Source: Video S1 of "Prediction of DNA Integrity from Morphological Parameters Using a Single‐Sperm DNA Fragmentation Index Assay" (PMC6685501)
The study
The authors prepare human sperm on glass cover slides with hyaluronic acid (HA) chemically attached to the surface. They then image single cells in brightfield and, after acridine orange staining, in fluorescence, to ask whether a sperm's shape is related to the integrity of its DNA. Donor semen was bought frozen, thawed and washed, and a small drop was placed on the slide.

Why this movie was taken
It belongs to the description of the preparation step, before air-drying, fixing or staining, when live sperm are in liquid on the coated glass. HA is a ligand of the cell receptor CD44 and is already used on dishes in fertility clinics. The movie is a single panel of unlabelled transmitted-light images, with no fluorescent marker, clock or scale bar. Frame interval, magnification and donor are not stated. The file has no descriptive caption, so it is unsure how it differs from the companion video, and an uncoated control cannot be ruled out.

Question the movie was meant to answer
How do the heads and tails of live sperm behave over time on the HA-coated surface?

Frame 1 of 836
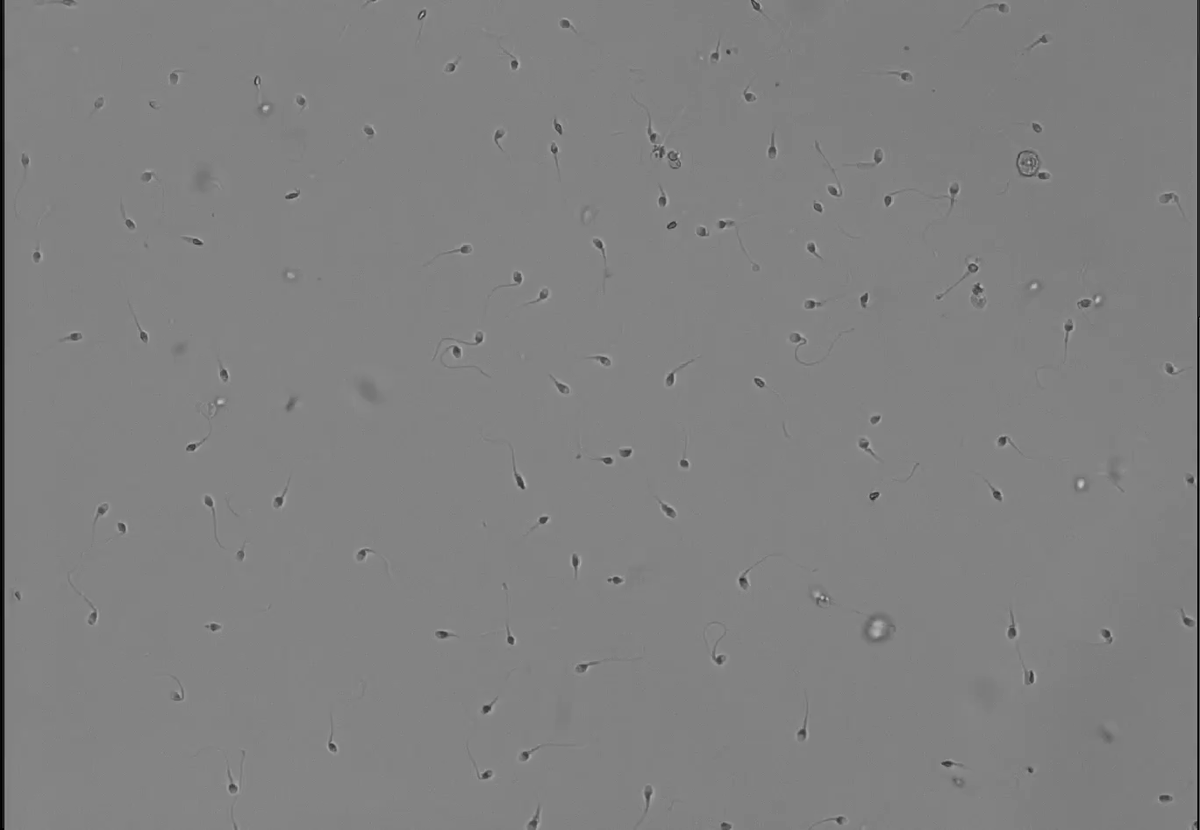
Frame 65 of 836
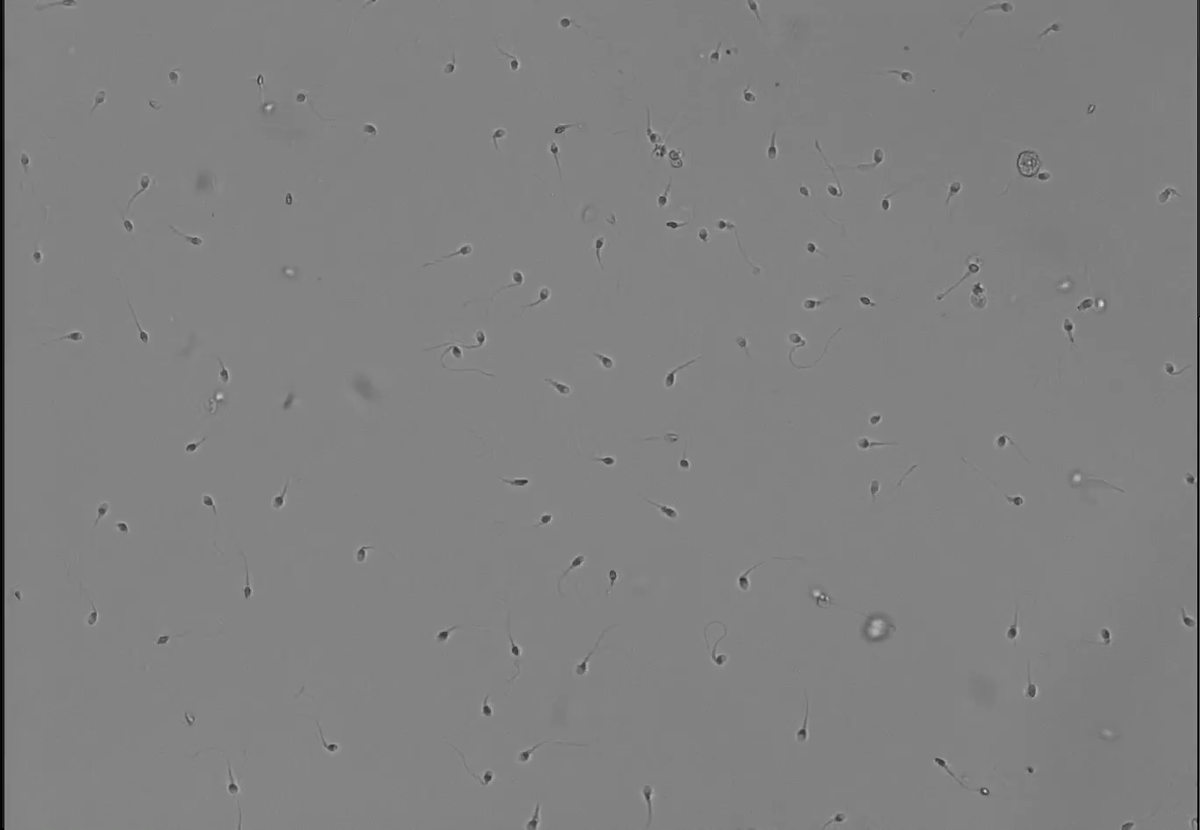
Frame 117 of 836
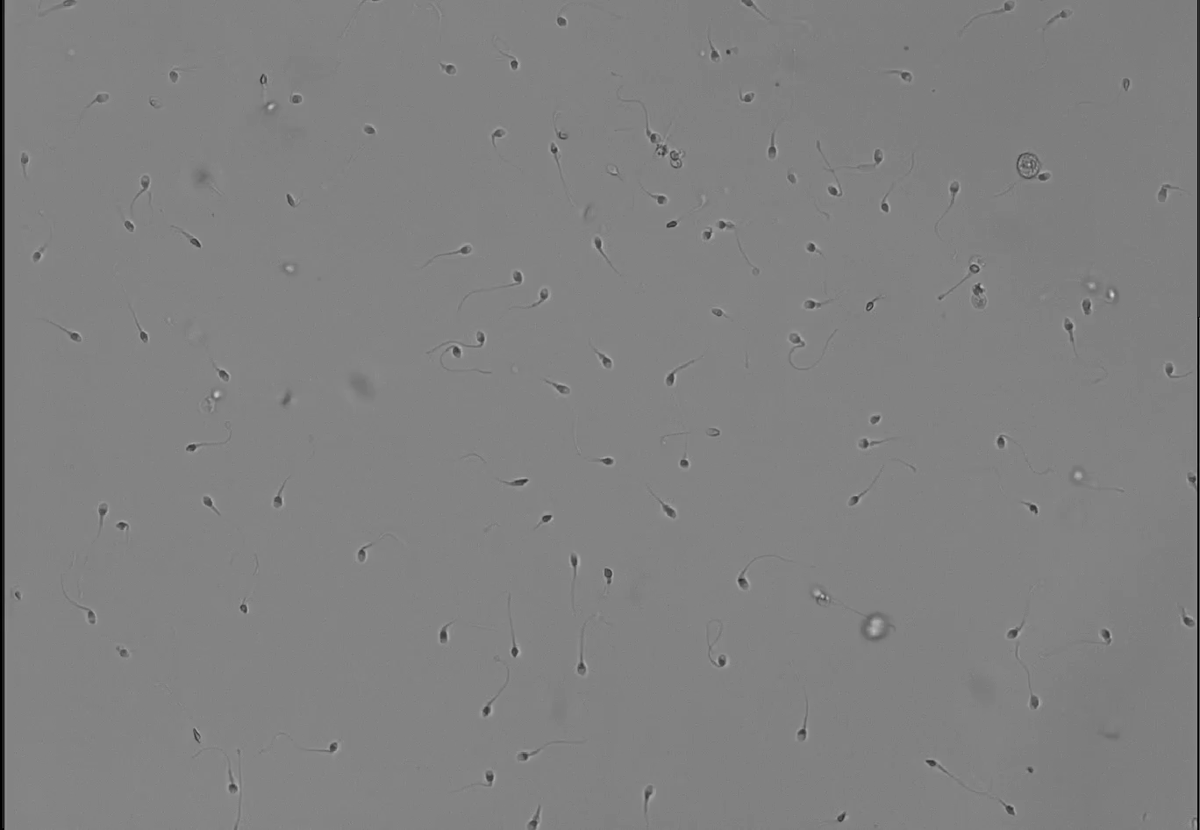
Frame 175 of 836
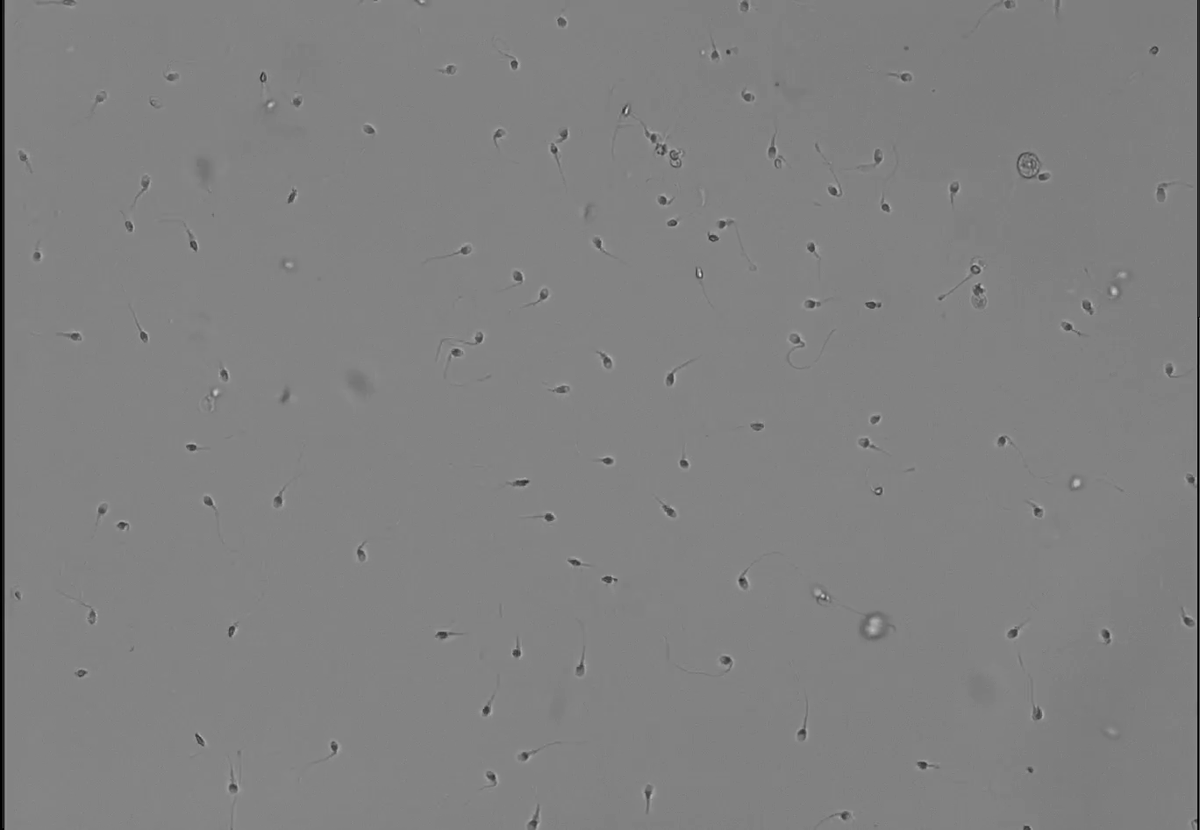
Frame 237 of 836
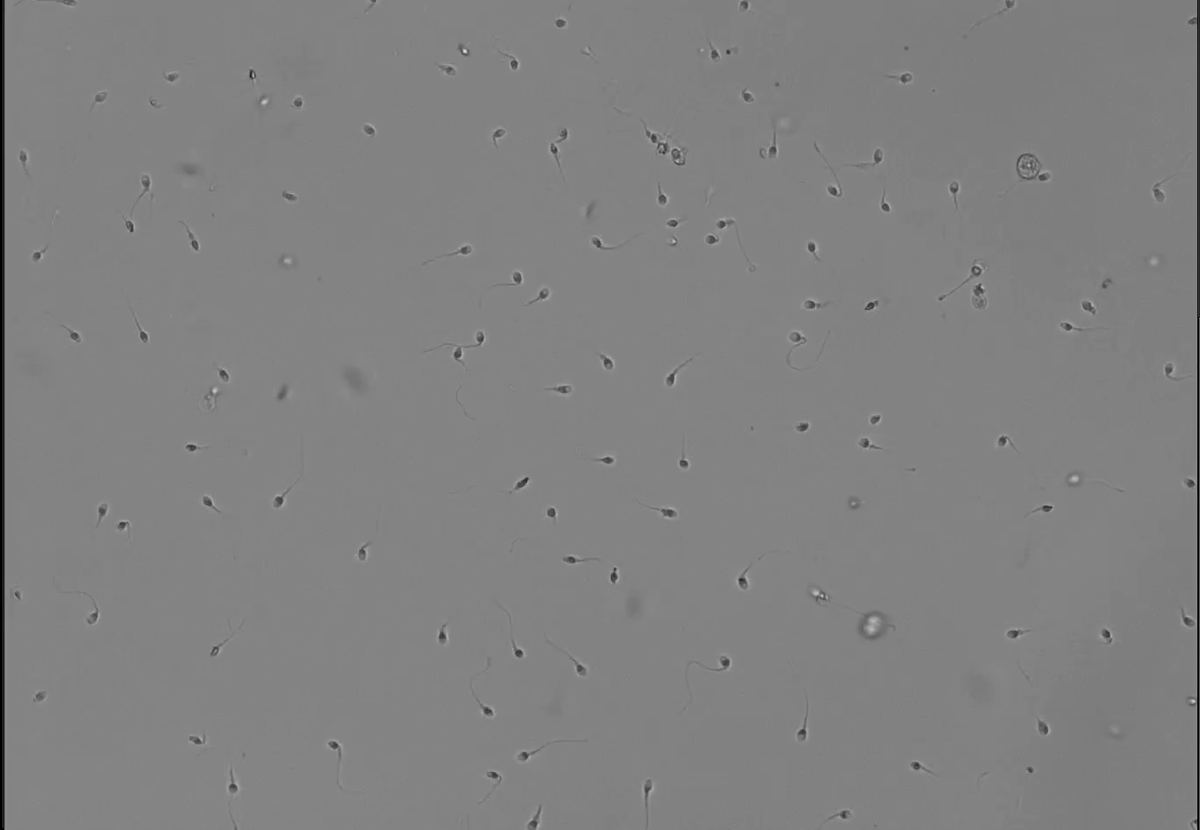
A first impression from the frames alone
A held sperm slips toward a flickering neighbour that had moved away first, as if the two cells are linked. Frames: a small out-of-focus body starts about one head length beside this sperm and alternates bright and dark for the whole movie, while a second bright body nearby crosses and leaves the field. From 1 to about 334 the flickering body moves two to three head lengths away while the held sperm stays. Between 361 and 413 the sperm shifts about two head lengths toward it, and the two then remain neighbours to the end. A faint dot or stalk seems to lie between them at 692-835. Note 8 called the cause of this slip invisible. Inference: the flickering body may be another sperm's head swinging above the glass, joined to the held cell by a flagellum or sticky strand. It would have stretched the link until the surface contact yielded. That would be cell-to-cell pulling as a cause of detachment, and possibly a third cell held away from its own head.

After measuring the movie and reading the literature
Stuck sperm slips as neighbour's tail sweeps past
One sperm stuck to coated glass spun faster and slid about three head lengths while the tail of another stuck sperm swept over it; a blurred body above it had moved off beforehand but showed no consistent, measurable pull on it.

The first reader's description holds up. One sperm, of 102 heads followed, starts a head length from a blurred body that flickers bright and dark. Mean separation grows from 15 to 40 pixels by frames 300-340; then the held head moves about 35 pixels, mostly in 321-427, and separation falls to about 21.

The proposed cause is not supported. Elsewhere in this movie a head has a visible strand to a blurred body, and their small movements agree well (0.47 and 0.77). The same measure on our pair gives nothing consistent before, during or after the slip, and afterwards the body wanders 17 pixels left without drawing the held cell along. One component during the slip (0.38) does pass one of two nulls, and a slack strand could escape the test. A thin line from the held cell's neck towards the body is seen at 193-245, but its contrast is slight and has gone before the slip, when tension should be highest. It may be the held cell's own tail (inference).

A different candidate was overlooked. A second stuck sperm lies 29 pixels below and turns slowly about its head. Its tail curves round the held cell in frames 343-423. In this period the held cell spins up to six times faster, is fourfold faster overall with that tail pointing at it (0.198 against 0.050 pixels per frame; shift p = 0.026), ends 67 pixels from the neighbour, then slows. The two heads move in opposite senses, beyond chance shifts. This much is seen; that the tail caused the slip, by contact or by flow, is untested. Counting against it: this is one event and the extreme of 32 neighbour pairs, which show no general effect (18 of 32); the spin link alone is not significant (p = 0.11); and the fast travel points nearer the blurred body than straight away from the neighbour. Spontaneous slipping under the cell's own beat is the main rival, because other heads, including lone ones in the companion movie, also shift.

The paper says only that heads lie flat with tails beating, and the figures and supplement pages opened show stills. Spinning about a head tether, spontaneous detachment and sperm-to-sperm attachment are published, most closely in mouse sperm (PMC4354980). What remains new is one relocation that coincides with a neighbour's tail sweep. High-speed imaging of both flagella and z-stacks of the blurred body would settle it.

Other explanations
1) Pull by the flickering body through a strand (first reader): about 15%. For: separation peaks just before the slip, motion is roughly towards it, a faint neck-to-body line is seen at 193-245, and a visible strand does join a head to a blurred body elsewhere in this movie. One correlation also leans this way: slip x 0.38, above the local shift limit 0.34 but inside the other-window limit 0.46; y -0.15. Against: line contrast is slight (1.7 vs 0.59-1.19 at control angles in 190-245) and gone before the slip (0.68 vs median control about 0.7, 300-345). Detrended motions do not agree: pre 0.20 (limit 0.20) and 0.07, slip 0.26 and -0.34 (y of wrong sign), post -0.05 and 0.03, whereas the same 9-image detrending on the visibly linked pair gave 0.47 and 0.77 against limits 0.27 and 0.30. That control is nearly rigid, so a slack strand could be missed. After the slip the body wanders 17 px left and the held cell does not follow. 2) Spontaneous slip under the held cell's own beating, neighbour coincidental: about 27%. For: of 8 tracks with the largest steps viewed, several moved without an obvious neighbour sweep, e.g. (798,338) while its own coiled tail opened, and (332,746) swam off; lone heads shift in the companion movie. 3) Drift, stage motion or repeated frames: about 1%; median net motion 4.1 px. 4) The body rides on the held sperm's own flagellum, or is separately anchored: open as identity, about 2% as cause. Its net path (-15,-49 px) resembles an ordinary defocused particle (-43,-43).

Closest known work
Nearest: PMC4354980 (opened). Same: sperm loosely tethered to glass spin, spontaneously detach and reattach, and stick to each other in duos and trios. Differs: mouse, BSA medium, joined at the head, no neighbour's tail implicated. Left as new: only the coincidence of a neighbour's tail sweep with one relocation on HA. PMC5680276 (opened): human sperm tethered by the head rotate at up to 0.5 Hz; no slipping. PMC9019019 (opened): hyperactivation releases porcine sperm from oviduct glycans; own beating, no neighbour. PMC5134015 (opened): model of one beating sperm on an adhesive wall. PMC7536416 (opened): live bovine sperm in oviduct, rotating heads; no cell-to-cell pulling in passages read. PMC7463926 (abstract only): head-to-head agglutination. Two searches for one sperm pulling or dislodging another found nothing closer.

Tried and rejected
Strand contrast against control angles: slight and gone before the slip, though real tails at control angles register (3.4, 7.2). Held-body correlation: no consistent signal, with one component above one of two nulls; positive control works (its 25-image x value, 0.74, is near its own limit 0.69). Tail-sweep effect in 32 pairs: failed. Spin against sweep: p = 0.11. The (332,746) track, doubtful earlier, was a cell that swam away. Automatic tracks of the body are approximate because its contrast reverses; one crop in a check was misplaced and blank.

